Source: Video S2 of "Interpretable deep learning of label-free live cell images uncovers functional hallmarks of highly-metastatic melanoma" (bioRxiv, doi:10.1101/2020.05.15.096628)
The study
The authors film single living melanoma cells without any stain and ask whether their appearance carries information about the cells' functional state, including how efficiently the tumour they come from metastasises. The cells include cell lines and patient-derived xenografts (PDX): human stage III melanomas passaged through immunocompromised mice and then cultured.

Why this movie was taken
It shows a representative whole field of view of one PDX culture, m481, as raw material for the single-cell analysis. Cells were seeded sparsely on top of a thick slab of rat-tail collagen I, to limit contact between cells and mimic dermal matrix. Imaging is phase contrast, 20x/0.8 NA, at 37 °C and 5% CO2. There is no fluorescent marker; grey levels reflect only the optical properties of cells and gel. Single panel, 180 frames, 1 min apart; the printed clock reads hours:minutes, 00:00 to 02:59. No scale bar is visible in the first and last frames.

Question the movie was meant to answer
What do individual m481 cells look like on collagen, and how do their shape, surface, texture and position behave over about three hours?

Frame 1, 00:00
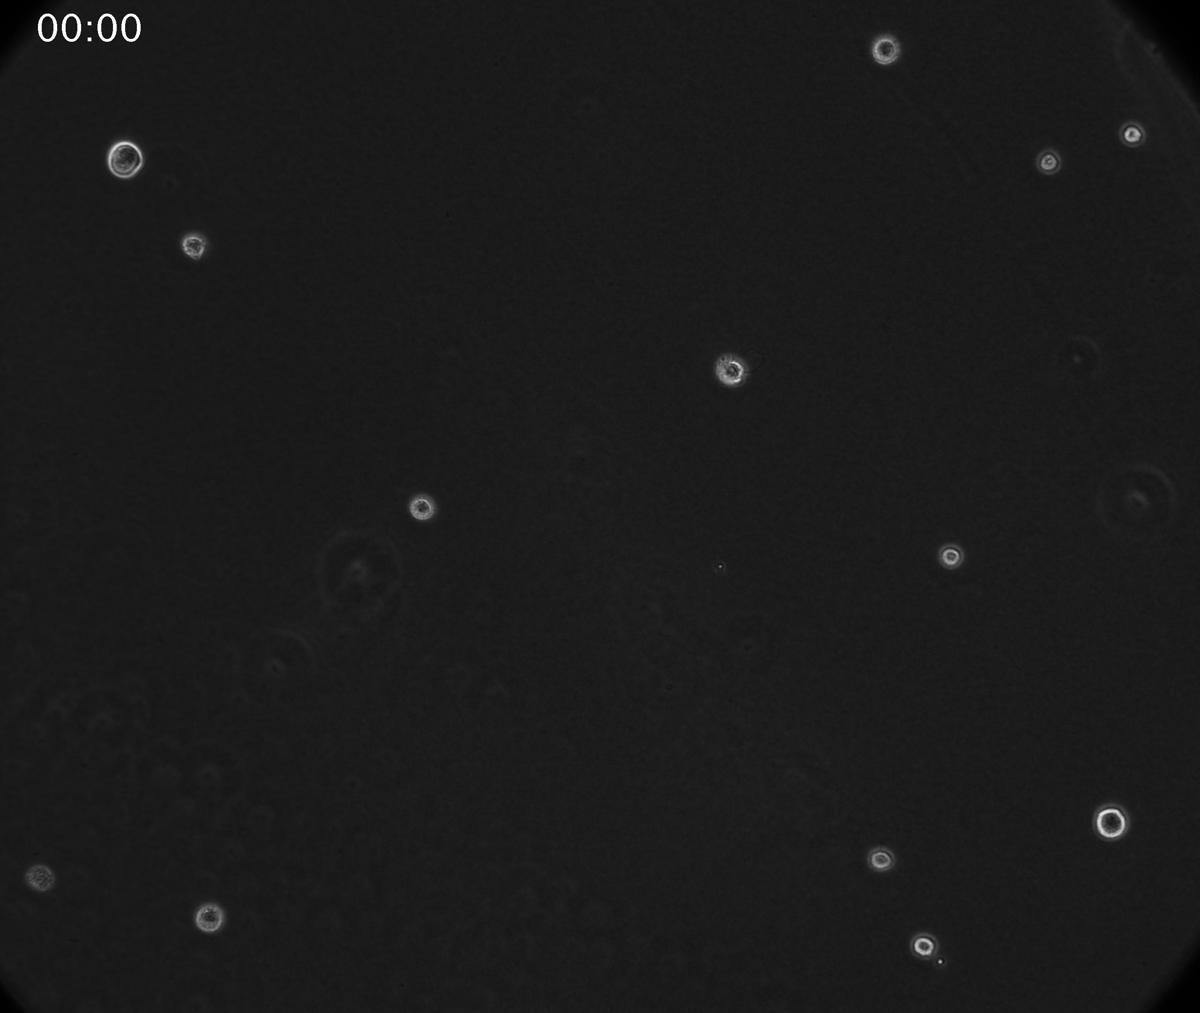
These are human melanoma cells, grown from a patient's tumour that was passaged through mice, now sitting singly on a thick, soft collagen I gel. Each cell can grip the fibres through integrins, while cortical actin and myosin II tension the membrane against internal pressure. The balance between adhesion, protrusion and cortical contraction decides whether a cell spreads, stays round or pushes out blebs, pressure-driven bulges where membrane detaches from the cortex. With no stain, phase contrast reads cell thickness and refractive index, so the experiment asks how much of a cell's state its shape, texture and movement give away.

At the start, about a dozen well-separated cells are all rounded, with no spread lamella or elongated body, so contractility probably dominates over adhesion-driven spreading; recent seeding or poor health could also keep them round. The cells already differ: some are large with a sharp bright rim, others small and compact or dull and granular. That mix may reflect volume, cell-cycle stage or viability, though height on the uneven gel also alters the halo. The granular cell near the centre has small dark pits along part of its rim, probably blebs. A faint, thin, irregular line also loops out beside it. It lacks a halo and the smooth dome of a bleb, so it could be part of the gel surface or material left on it, or a very thin extension of the cell; whether it moves with the cell needs later frames.

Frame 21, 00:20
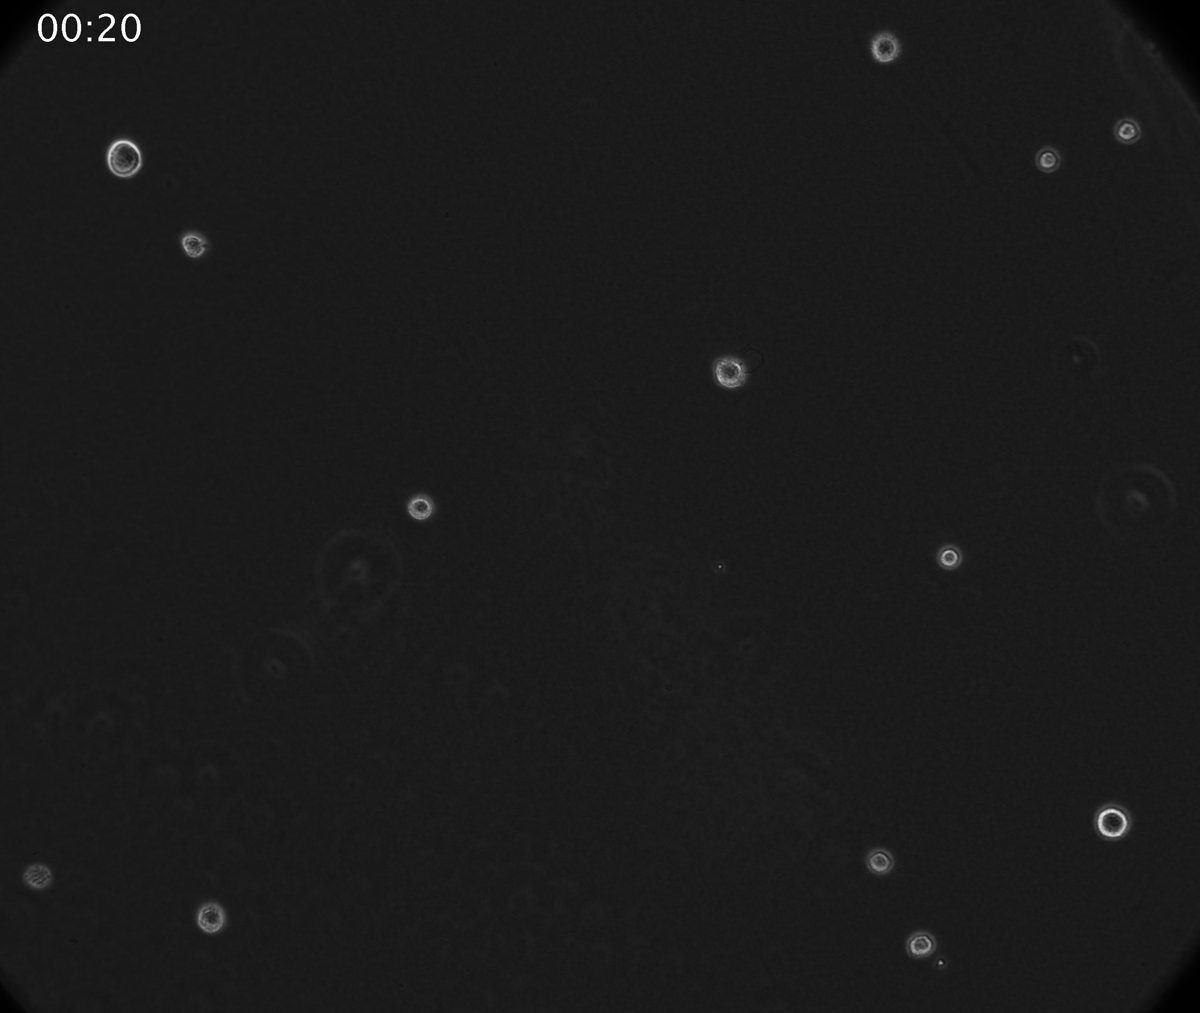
The granular cell near the centre blebs repeatedly. Pale, thin-walled swellings sit on its side away from the paired small cells at 00:02 to 00:04, the outline is nearly even at 00:05, and from about 00:07 to 00:17 clusters of small, dark-centred blebs crowd the opposite flank, changing from one minute to the next. Only one or two small pits remain by 00:18 to 00:20. Probably myosin-driven pressure pushes membrane out where its attachment to the cortex is weak, cytosol with few organelles fills the bulge and makes it look dark, and actin then reassembles beneath the membrane and pulls it back. Recovery of the outline argues against simple lysis, though blebbing alone does not prove health, because apoptotic cells bleb too. The faint loop beside the cell keeps its shape and place through all these cycles, so it is not one of the blebs and more likely lies on the gel.

The other cells stay rounded and nearly in place. The outermost of the paired small cells loses its bright centre, becomes slightly angular and shifts by about a fifth of its width, perhaps settling, weakly gripping or rolling on the gel. No cell has spread or elongated, so surface activity is not yet producing clear migration.

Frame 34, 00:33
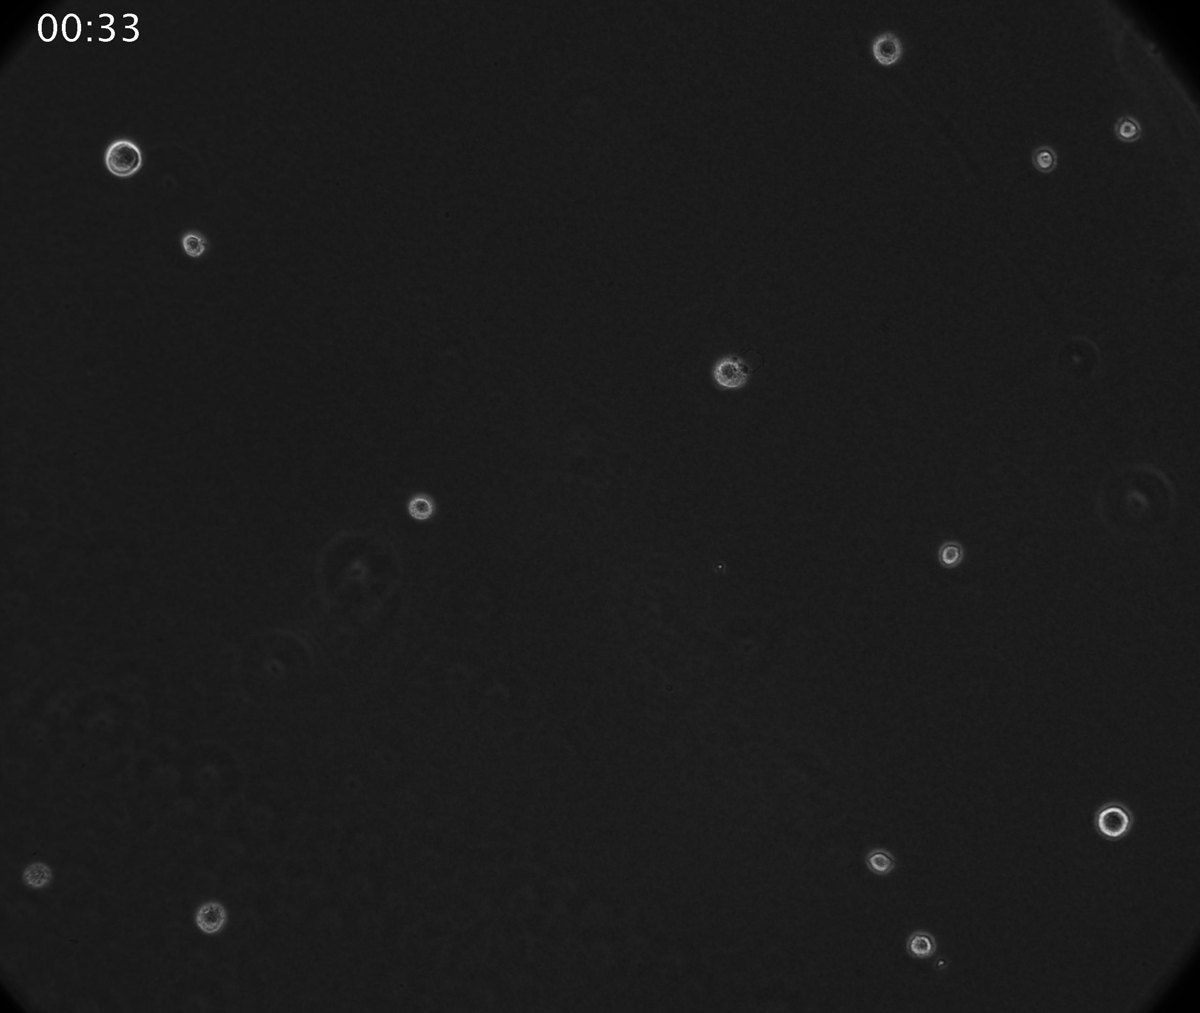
The granular cell near the centre blebs almost continuously, mostly on the flank facing the paired small cells. A dark-centred cap swells there by 00:21 to 00:23, and blebs of different size and position follow in nearly every frame to 00:33, with only a brief lull at 00:28 to 00:29, when a shallow, pale swelling is the main relief. Individual blebs in other cells expand in 10 to 30 seconds and retract over 1 to 2 minutes (PMC4632591), so consecutive frames probably catch overlapping and successive blebs, and no single bleb can be followed for long. Recurrence over one broad flank suggests a sector of weaker cortex or membrane attachment, which tempers the earlier impression that the site roams around the rim. The cell stays in place, so the blebs are not gaining traction on collagen.

Two smaller cells, one between this cell and the large bright-rimmed cell and the other beside that large cell, become slightly oval, perhaps through mild cortical asymmetry or tilting. The inner of the paired small cells creeps about a tenth of its diameter away from its partner, which scarcely moves. Such unequal motion argues against stage drift but does not distinguish crawling from rolling. No cell spreads.

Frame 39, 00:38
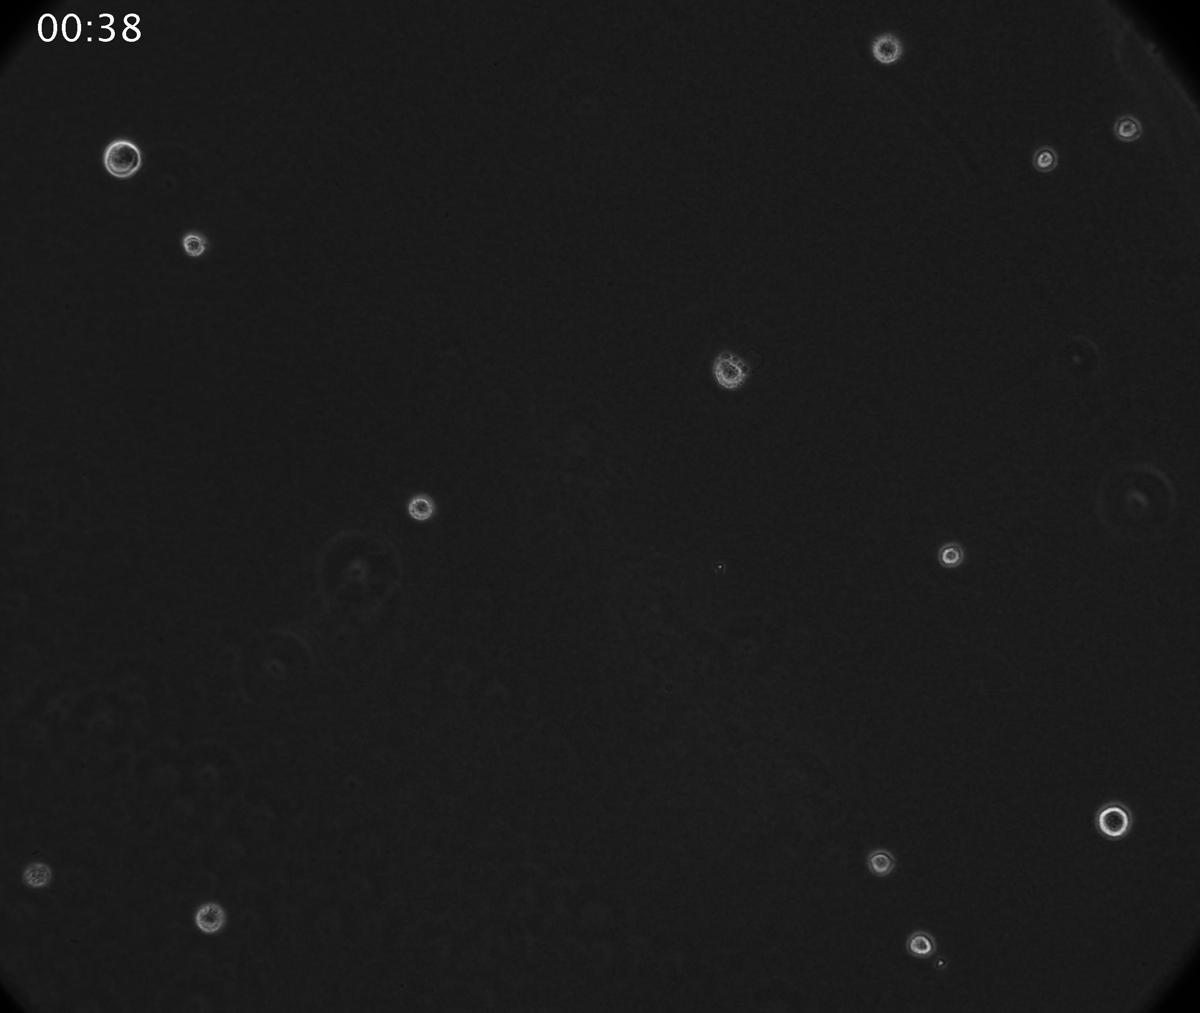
The granular cell near the centre keeps blebbing, and its active zone shifts along one side. The blebs facing the paired small cells at 00:33 have shrunk by 00:34, when a larger, double one caps the rim up to a quarter-turn away. Only one small, dark bleb stands out at 00:35, a broad cap rises again at the second site by 00:36, and by 00:38 a row of about four thin-walled blebs lines the arc joining both sites. This weakens my earlier idea of a single weak patch: a broad sector of cortex probably gives way at different points as actomyosin seals earlier blebs, although rolling of the cell could also move the site. Several small blebs could vent pressure together, but the cell gains no clear ground.

The two small cells that had become oval, one between this cell and the large bright-rimmed cell and one beside it, look rounder, though both keep a slight corner. Their elongation was therefore mostly reversible, from tilting or a passing cortical imbalance. No cell spreads.

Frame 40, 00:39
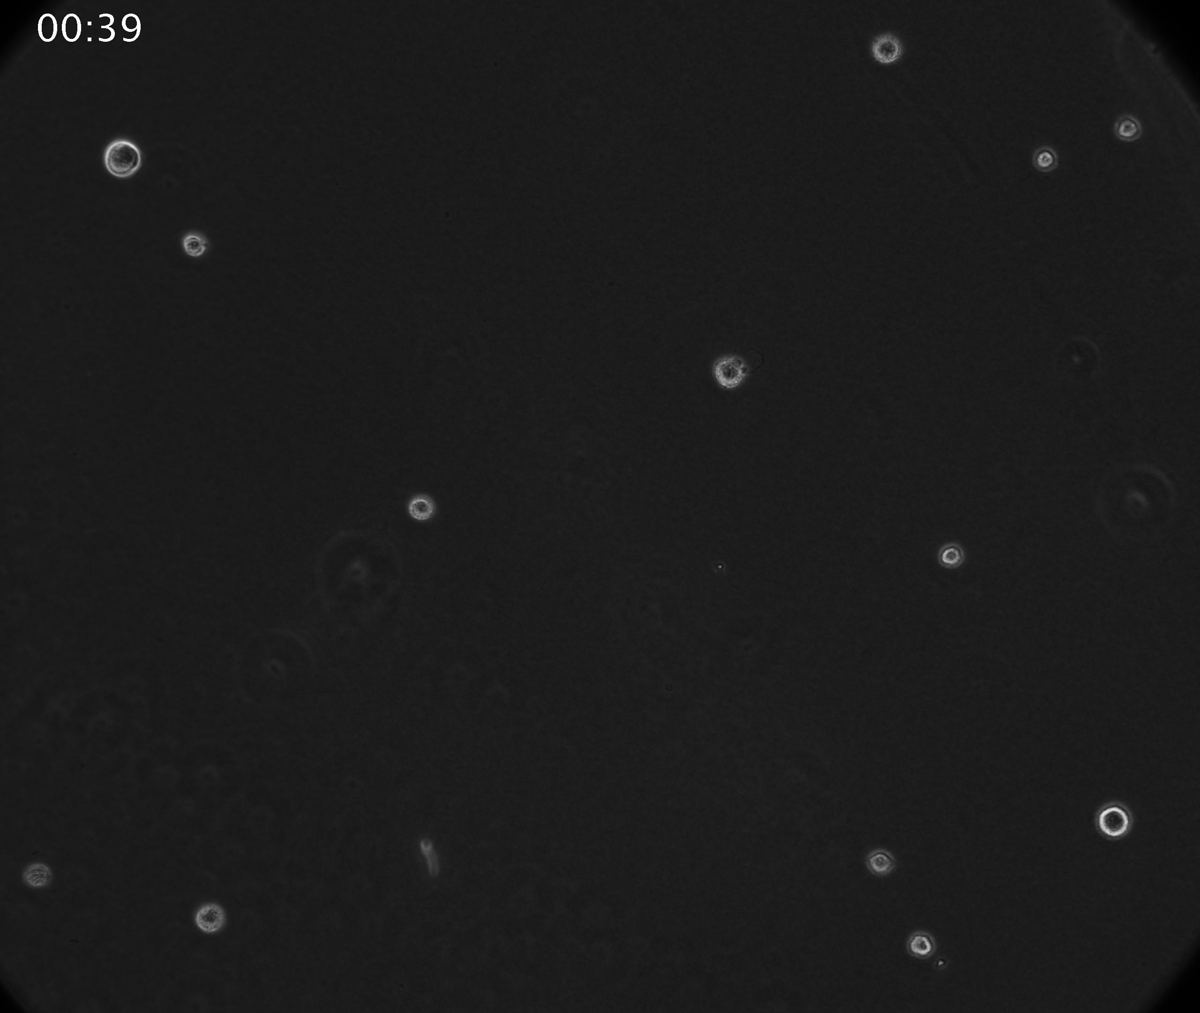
The granular cell near the centre pulls in about half of its row of blebs within a minute. The broad cap at one end of the row at 00:38 has gone by 00:39, leaving two distinct dark-centred blebs toward the paired small cells. That speed fits the actomyosin-driven retraction known in other blebbing cells, which takes 1 to 2 minutes (PMC4632591), and supports the view that frames several minutes apart catch different blebs. The cell body stays in place.

The elongated object that appears in the empty gel between the lower cells is unlikely to be a cell that has spread. Nothing lay there a minute earlier, it is narrower than the resident cells, and it is a bright head with a trailing smear. It is probably a loose fragment or small cell drifting in the medium, smeared by its motion during the exposure; only its persistence in place would suggest attachment.

The other cells remain rounded, at most slightly angular, with no spreading.

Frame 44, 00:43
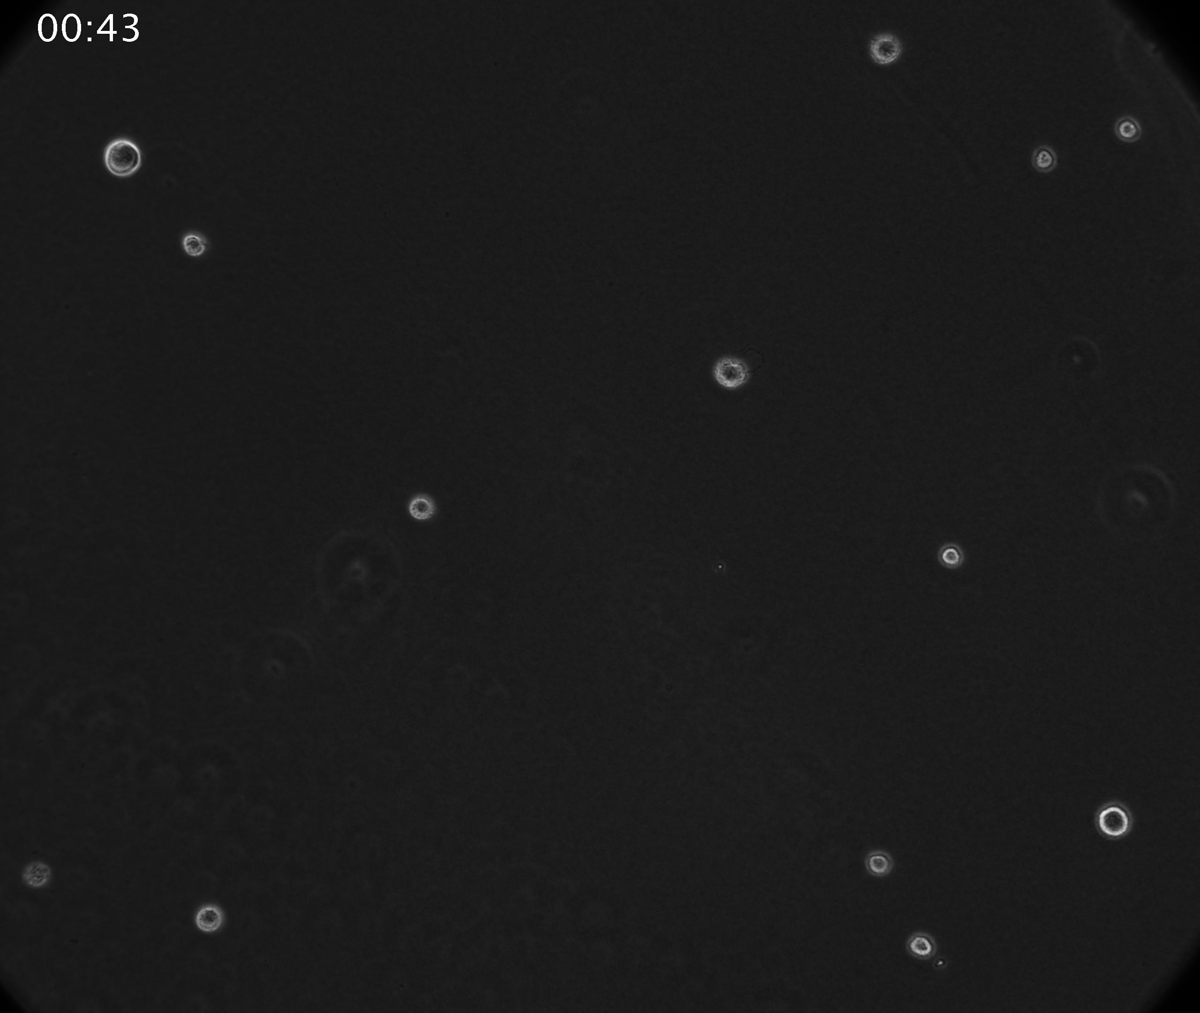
The granular cell near the centre enters a quieter phase. Several small blebs still line the active arc at 00:40, almost all are gone by 00:41, and the rim stays nearly continuous through 00:43 apart from a small dark pit and a faint, shallow swelling. The cell is then slightly wider than tall. Actomyosin has probably resealed most of the weak cortical sector, and venting through the earlier cluster of blebs may have eased pressure for a while. One-minute sampling could still miss brief blebs, or they could face up or down, out of profile.

The elongated object between the lower cells is gone by 00:40, which confirms that it was drifting in the medium and not attached.

The outer of the paired cells and the small cell beside the large bright-rimmed cell lose some of their angularity, so that asymmetry was again transient. No cell spreads or clearly migrates, consistent with adhesion remaining too weak to overcome cortical tension.

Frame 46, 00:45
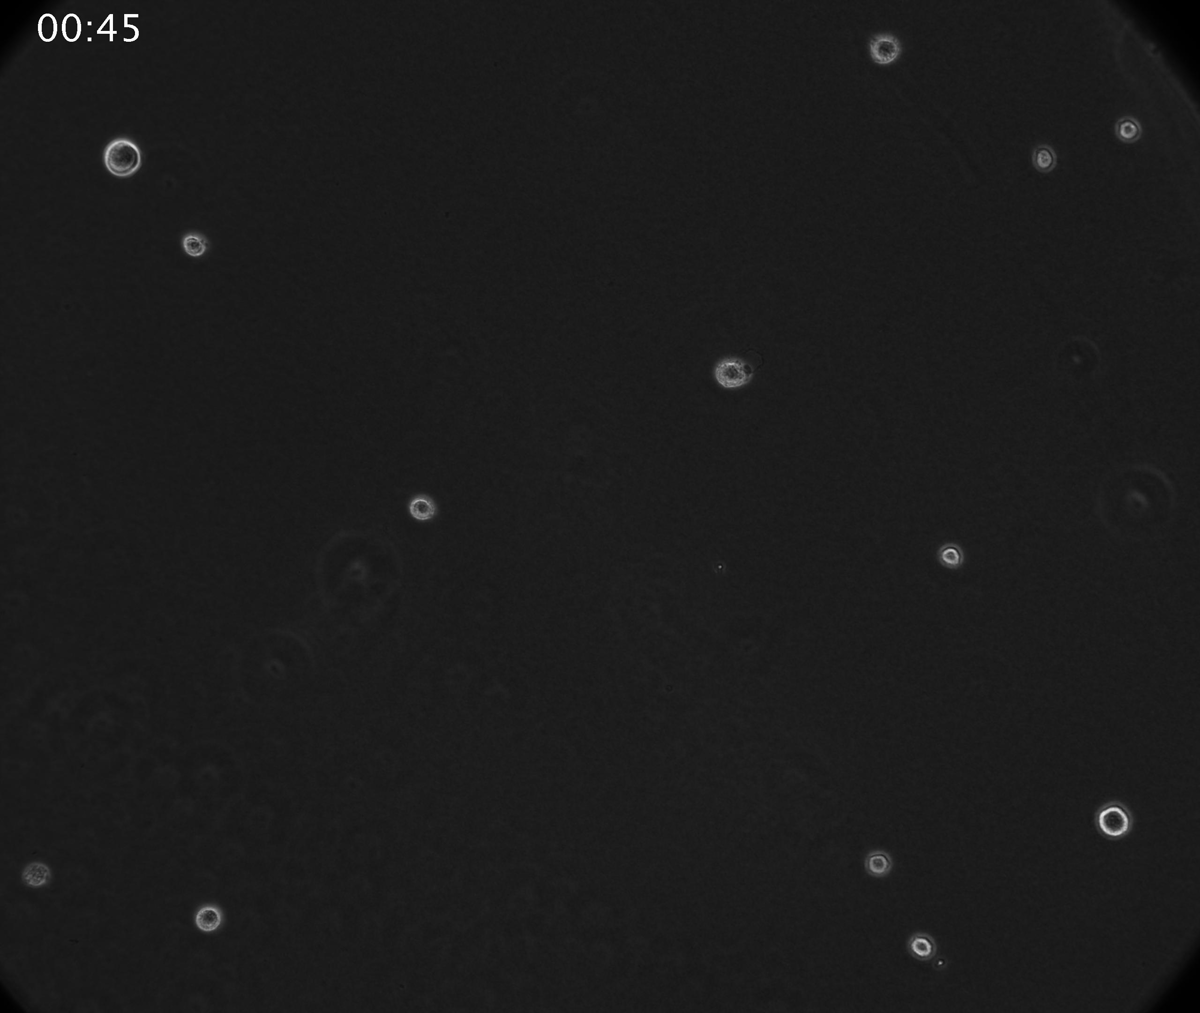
The granular cell near the centre ends its quiet phase and blebs again. Its rim is still nearly continuous at 00:44, but by 00:45 a large, dark-centred bleb with smaller ones beside it has formed on the side facing the paired small cells, stretching the outline sideways. The lull lasted only about four minutes, so the cortex there was resealed but not durably strengthened. Myosin probably rebuilt pressure until membrane detached again in that weak sector, and appearance within a minute fits fast, pressure-driven expansion.

The faint loop just outside the same flank has not changed while these blebs came and went. That fixed form fits something lying on the gel, or material the cell left there, and not a bleb waiting to be pulled back.

The inner paired cell becomes slightly oval, as others have done reversibly. No cell spreads or migrates.

